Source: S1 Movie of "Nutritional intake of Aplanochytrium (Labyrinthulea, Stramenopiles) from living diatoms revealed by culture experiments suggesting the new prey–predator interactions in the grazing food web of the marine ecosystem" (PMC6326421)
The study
The authors ask where labyrinthuleans, marine heterotrophic protists usually regarded as decomposers, get their nutrients. They grow axenic labyrinthulean strains together with axenic diatoms in two-membered cultures and observe and count both partners.

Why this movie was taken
It is the overview record of one such culture, Aplanochytrium sp. (strain SEK 717) with the chain-forming diatom Skeletonema (marinoi-dohrnii complex, strain NIES 324), in f/2, an inorganic algal medium. Single field, differential interference contrast light microscopy in natural colour, no fluorescent markers. Living Skeletonema cells look yellow; at the start they are dispersed around a small white Aplanochytrium colony near the centre. Aplanochytrium vegetative cells are spherical, about 5–10 µm across, and bear fine thread-like extensions called ectoplasmic nets. The time-lapse covers 14 h 3 min (843 min) in 281 frames, so about 3 min per frame (calculated from the frame count). No clock is printed. Scale bar 50 µm.

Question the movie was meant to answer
When Aplanochytrium and living diatoms share a culture, do they interact, and does the position, appearance or number of either kind of cell change over time?

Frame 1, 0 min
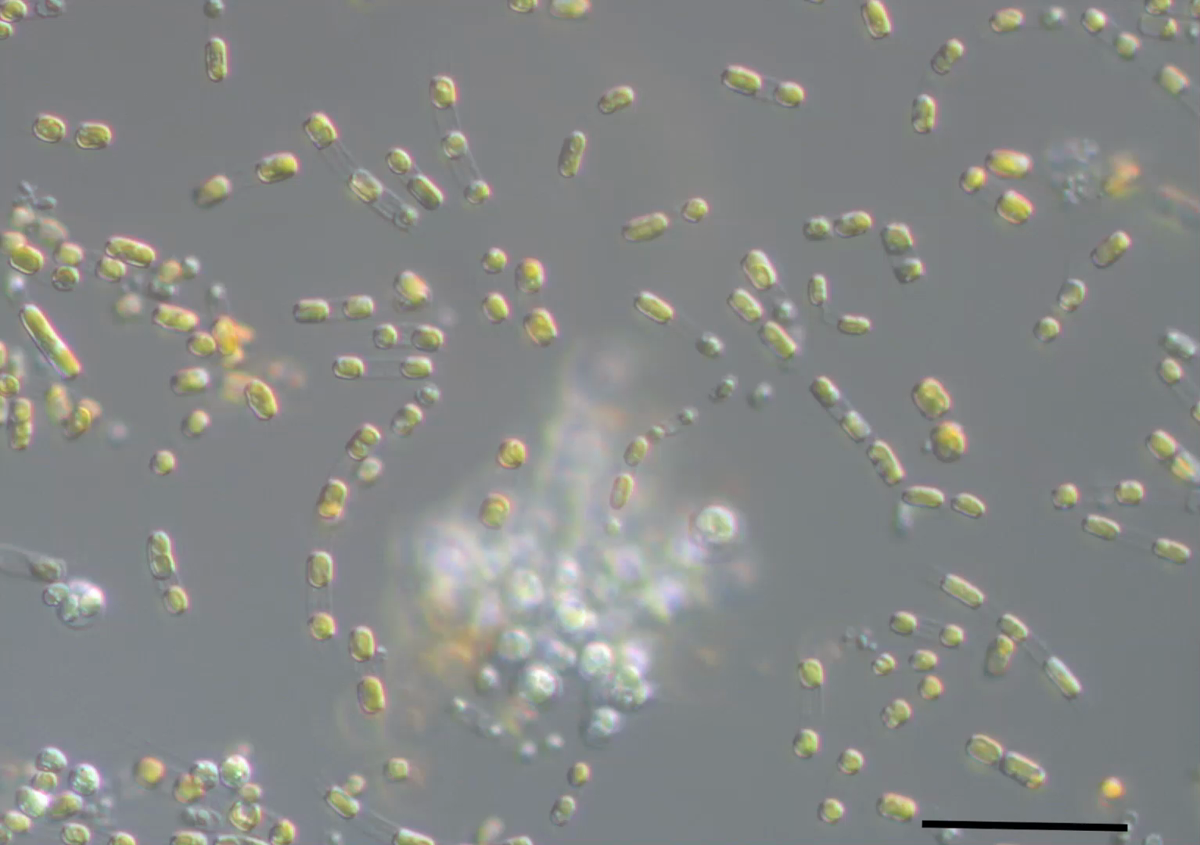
Two partners share this culture, and only one can fix carbon. *Skeletonema* is photosynthetic: its plastids, which typically carry chlorophyll and fucoxanthin, give living cells their yellow, and thin silica processes link neighbouring cells into chains, visible here as fine parallel struts across the gaps. *Aplanochytrium* has no plastids, so its cells are pale, refractile spheres. In labyrinthulids generally, ectoplasmic nets, wall-less membrane extensions from the cell surface, attach to substrates, carry digestive enzymes, take up nutrients and can support gliding. Because f/2 supplies no substantial organic food, *Aplanochytrium* growth should depend on diatom carbon, whether exudates, dead cells or living prey. The movie tests whether living cells are approached and used.

At the start, the partners are largely separate. Most diatoms are well pigmented, in short chains or singly, scattered around a mound of *Aplanochytrium* that rises out of the focal plane. Interaction may already have begun: a few yellow cells lie over or beside the mound, orange material at its edge is possibly degraded diatom, and smaller pale clusters sit elsewhere. Some chains include shrunken, pale members, so some diatoms were probably failing before filming, from feeding or ordinary senescence. Nets are not resolved, so contact cannot yet be judged.

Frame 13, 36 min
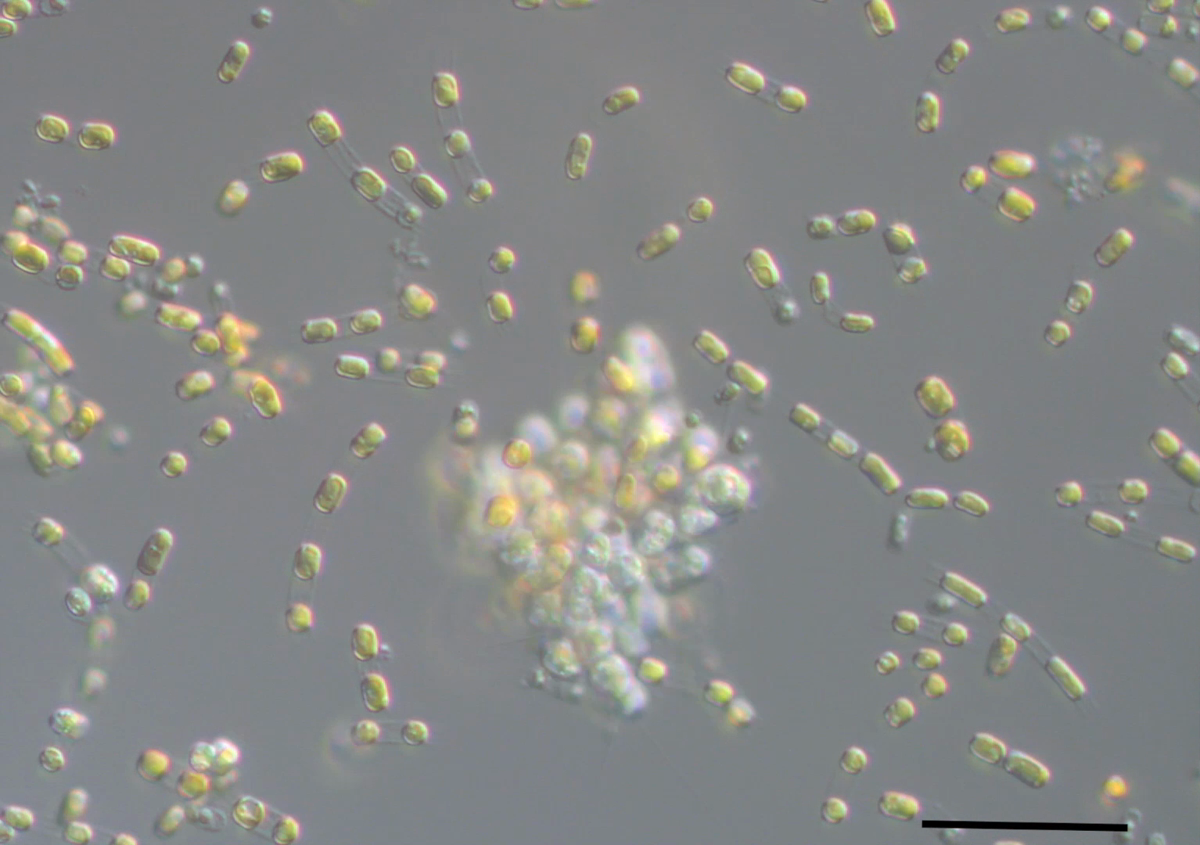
The *Aplanochytrium* colony is rearranging and beginning to draw diatoms in. Its blurred upper column shortens and individual spheres come into focus as the mound contracts or settles. Several intact, yellow *Skeletonema* cells now sit at its margin. One pair from beside the mound swings end-on against its lower tip, covering about 25 µm mostly in the last 12 minutes. Just above the mound another pair shifts inward by about 10 µm, and on the opposite flank a small cell with a shrunken partner moves in by a similar distance. The long chain next to that cell does not follow and even drifts a few micrometres outward. Such selectivity makes bulk flow unlikely; diatoms lack flagella, and *Skeletonema* has no raphe for gliding, so the movers are probably being pulled by ectoplasmic nets too thin to resolve here.

*Aplanochytrium* cells elsewhere are moving too: the spheres clustered near the lower-left margin disperse. A file of cells hangs below one small pale group there; it is partly blurred but yellowish, so it is probably a *Skeletonema* chain held at one end with a sphere or two beside it.

Yellow material now visible within the mound may partly have been hidden by defocus, so the initial separation was probably overstated. The newly gathered cells remain pigmented, so this shows capture but not yet digestion.

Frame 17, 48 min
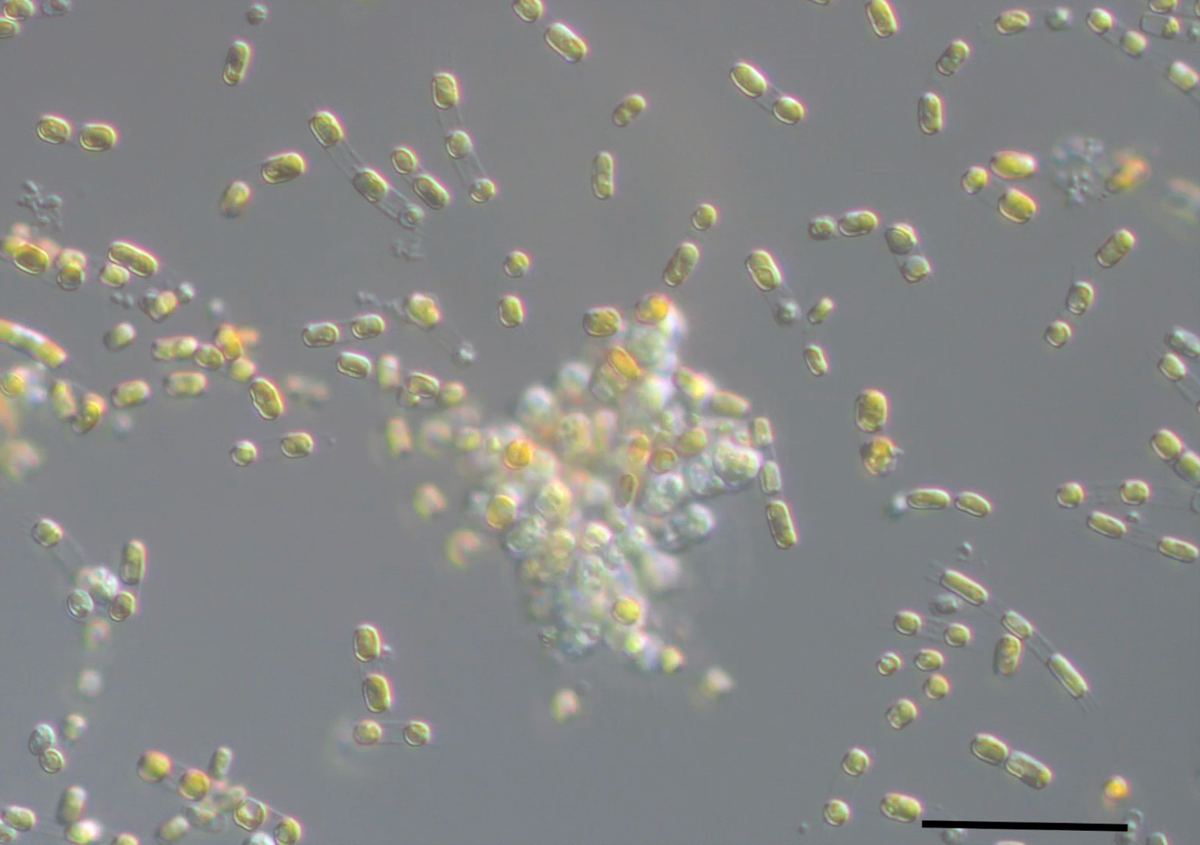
The colony's capture zone is widening, and whole *Skeletonema* chains are now being hauled in. Between 42 and 45 min, the chain on the right flank separates from a neighbouring pair and sweeps roughly 25 to 30 µm to lie along the mound, while that pair stays put. The pair above it turns onto the colony's shoulder. On the opposite side, a four-cell chain swings in lower end first, then blurs against the margin by 48 min, so it has probably been lifted toward nets above the focal plane.

Diatoms still tens of micrometres away also shift inward, while others at similar distances stay still. Approach from several sides, with neighbours left behind, argues further against bulk flow and fits patchy net attachment followed by traction. The sudden jumps suggest that tension builds until a chain comes free, though this is a guess. Because silica processes link the cells, one attachment could bring in several.

Captured cells remain largely pigmented, so digestion is not yet evident.

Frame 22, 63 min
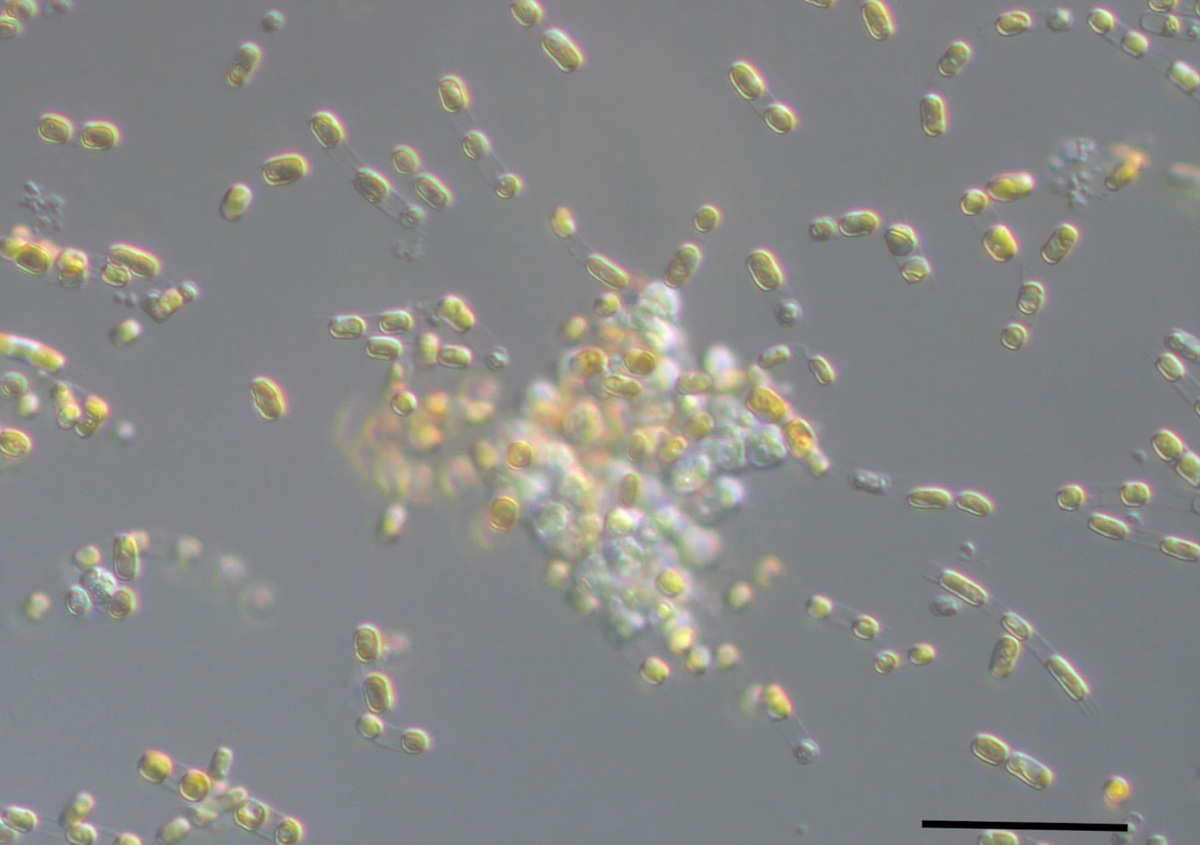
[63 min] The *Aplanochytrium* colony is now hauling in whole assemblages, and its surroundings are starting to empty. Between 54 and 57 min, a raft of roughly ten diatoms and orange debris on its left flank tears away from a neighbour left in place, swings inward and blurs, so it is probably being lifted toward nets above the slide. Toward the lower right, a chain jumps about 25 µm and small cells line up and follow it in. A granular orange diatom and its partner reach the right-hand lobe by 54 min.

Not all pulls are abrupt: the pair above the mound slides in over the full interval, speeding up near the end. Steady reeling, plus slippage when attachments give way, could explain both patterns.

A string of cells tethered to the lower-left satellite clump swings round toward the main colony, hinting that the two now share a net. The extra orange at the mound arrived with the raft, so it is not evidence of digestion; most captured cells remain pigmented.

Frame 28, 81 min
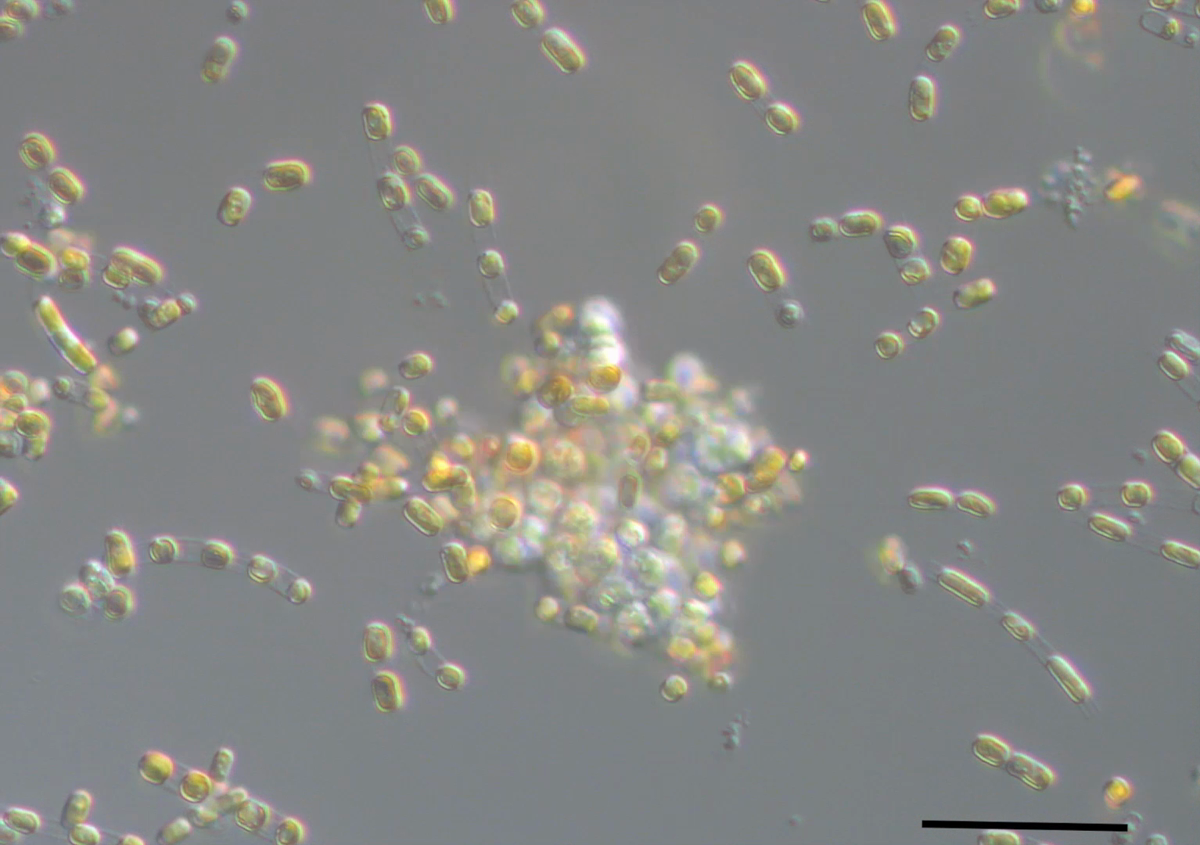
The *Aplanochytrium* colony is consolidating its catch while still pulling in diatoms from farther out. By 69 min it has gathered the pair on its upper shoulder and folded nearby left-hand chains into the raft; a four-cell chain at lower right follows and merges with the margin by 78 min. Between 75 and 78 min the raft packs against the colony and the upper mound shifts toward it. Several diatoms lower in the mound barely move, so the colony is deforming rather than drifting, perhaps as tension redistributes through its nets.

Farther out, a three-cell chain above travels about 30 µm, creeping at 1 to 2 µm per minute until it covers the last 12 µm or so between 78 and 81 min, while a right-hand group swings inward mostly after 75 min. Below, one pair separates from another that stays behind, so traction may be parting chains.

The string at the lower-left clump is now clearly a *Skeletonema* chain that swung up and back, weakening my suggestion of a net shared with the main colony. Captured cells stay pigmented; digestion remains unproven.

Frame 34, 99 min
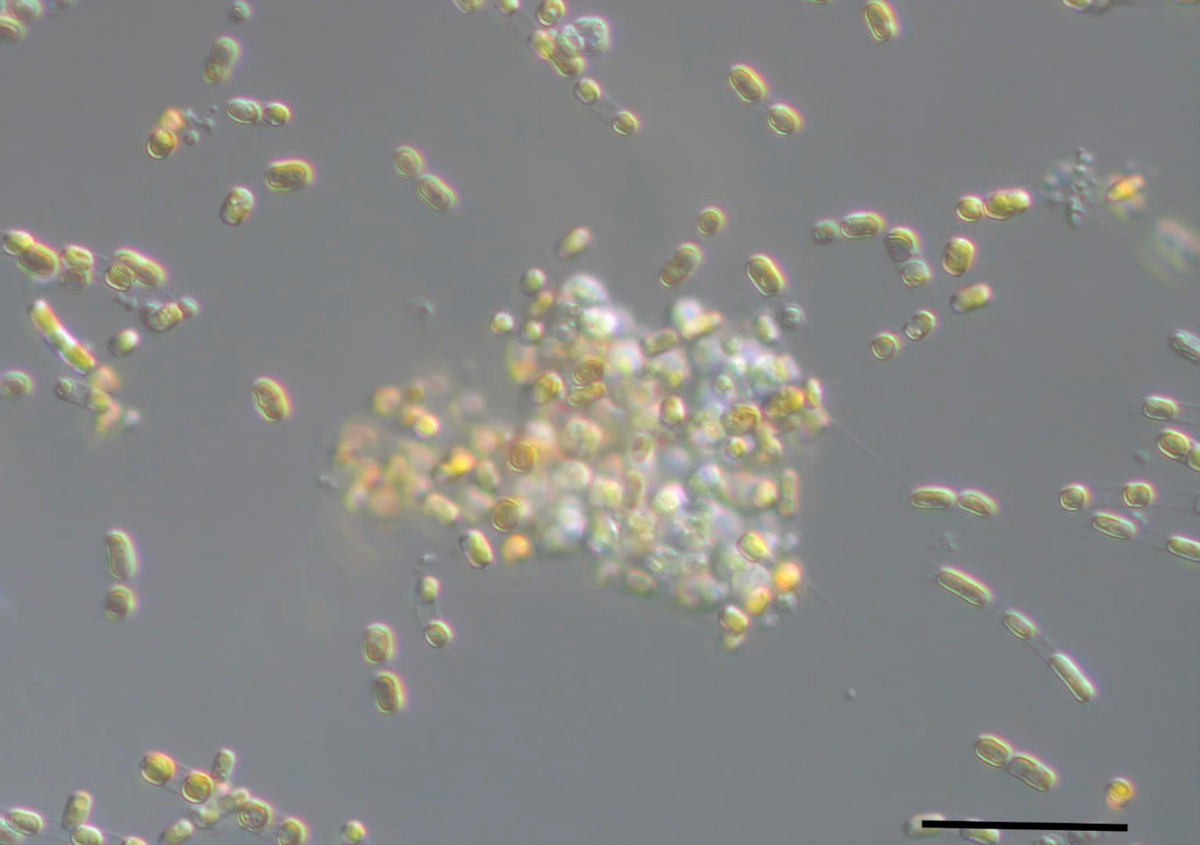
The *Aplanochytrium* colony's tethers are now visible. A fine straight thread is faintly present on its right flank at 93 min and by 96 min runs all the way to a *Skeletonema* pair tens of micrometres away; a second appears lower on that flank at 99 min. They are probably taut ectoplasmic nets or bundles of them, the first direct support for the pulling inferred earlier. That pair has hardly moved, so a thread can attach without immediately hauling.

On the left, a diatom chain bridges the satellite clump and the raft at 84 min, loses its hold on the clump at 87 when its free end drops away, bridges again at 90 to 93, then disappears inward by 96 min. The clump's pale cells leave by 99 min, stranding two diatoms. This revives the shared-net idea I had weakened, though I cannot trace those cells into the colony. Above, a three-cell chain reaches the upper mound, and part of another group swings in after 90 min, leaving a pair behind.

A pale cluster, probably *Aplanochytrium*, enters at the top with diatoms, while an upper-right pair disappears from view; other colonies may be pulling too. Captured cells largely keep their pigment, so digestion remains unproven.

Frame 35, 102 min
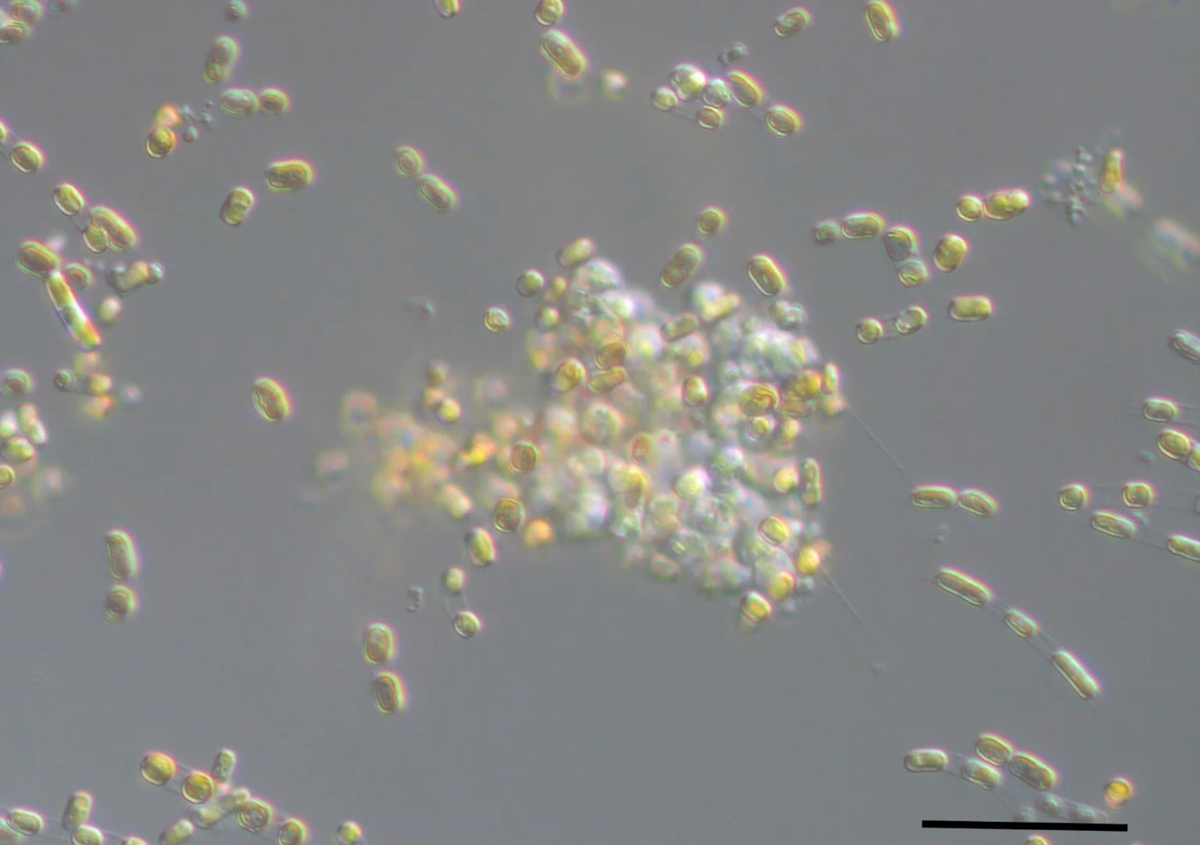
The *Aplanochytrium* colony is now being drawn toward its own tethers. Most of its spheres and captured diatoms shift about 5 to 7 µm toward the right flank, while the tethered *Skeletonema* pair stays put and the visible thread to it shortens by a few micrometres. A contracting net pulls on both ends, so the less firmly held end should move; that pair is probably stuck to the glass. A second thread shows more clearly at lower right, and a small particle near its line shifts with the colony. Two diatoms beneath the raft barely move, so the mound is shearing past some cells rather than being carried by flow.

The small pair below the mound follows inward. At the top, the pale cluster and its diatoms travel 20 to 30 µm to lie against a pair that stays still, supporting the earlier guess that other colonies also gather prey. A pale, yellow-studded group enters at the left edge. Captured cells remain pigmented.

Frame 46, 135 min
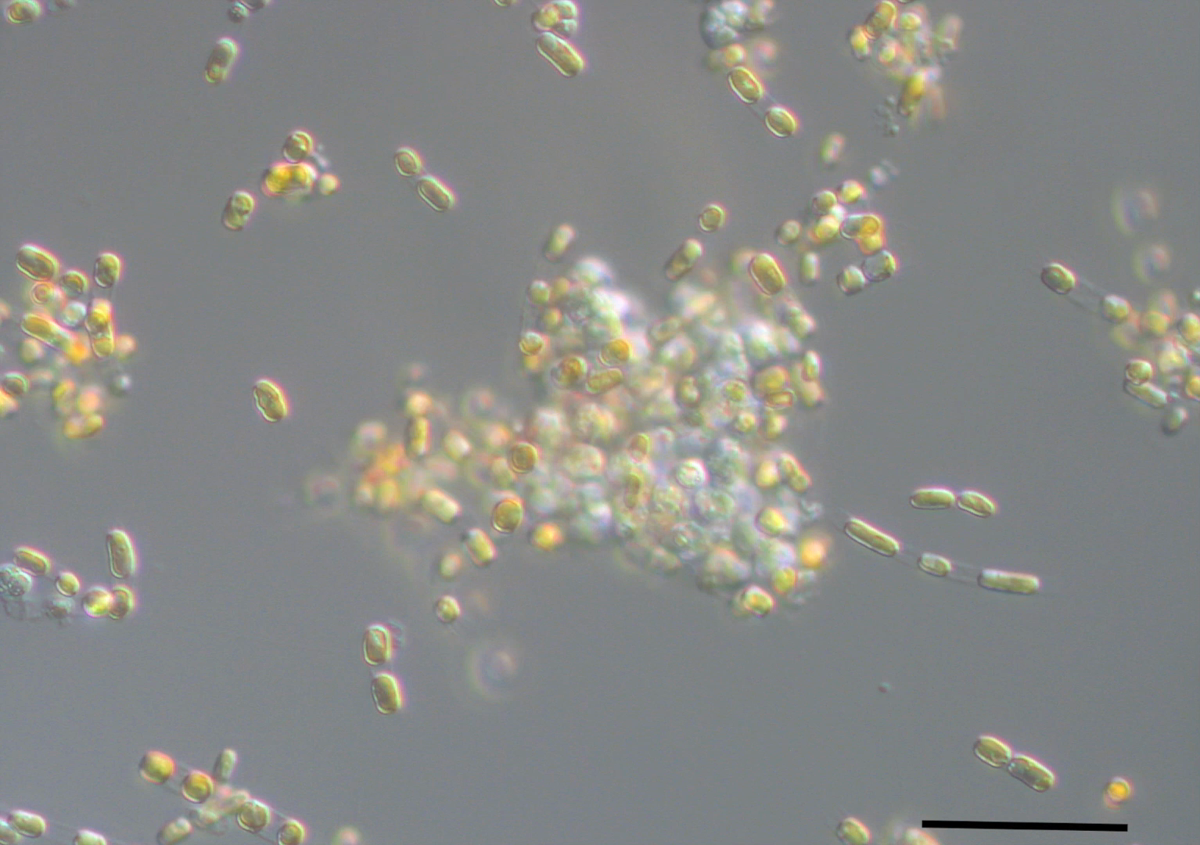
Gathering has spread from one central colony to several moving centres, each probably a knot of *Aplanochytrium* whose nets hold diatoms. They now divide prey between them: in the assemblage at the colony's upper right, a row of three is hauled to the colony and blurs against it by about 111 min, while another three move the opposite way and join the group at the top by 117. At the left edge, scattered *Skeletonema* and pale cells pack into a persistent clump by 114 min, and another forms at the right edge by about 123 min. From the top group, diatoms and pale cells leave their neighbouring pair behind between 123 and 129 min and travel about 30 µm to the colony's upper right. At upper left, what looks like one small party moves toward the colony by 117 to 120 min, swings back by 126, advances again by 129 and returns by 132, passing diatoms that stay still. Repeated reversal argues against flow and suggests competing tethers or crawling on nets.

The lower-right three-cell chain also advances about 25 µm, mostly before 120 min. The tethered pair remains fixed, but its thread is no longer visible and the adjacent flank has drawn back slightly, so that attachment may have slackened or released.

Orange cells are more prominent in the clumps, but crowding could explain this; digestion remains unproven.

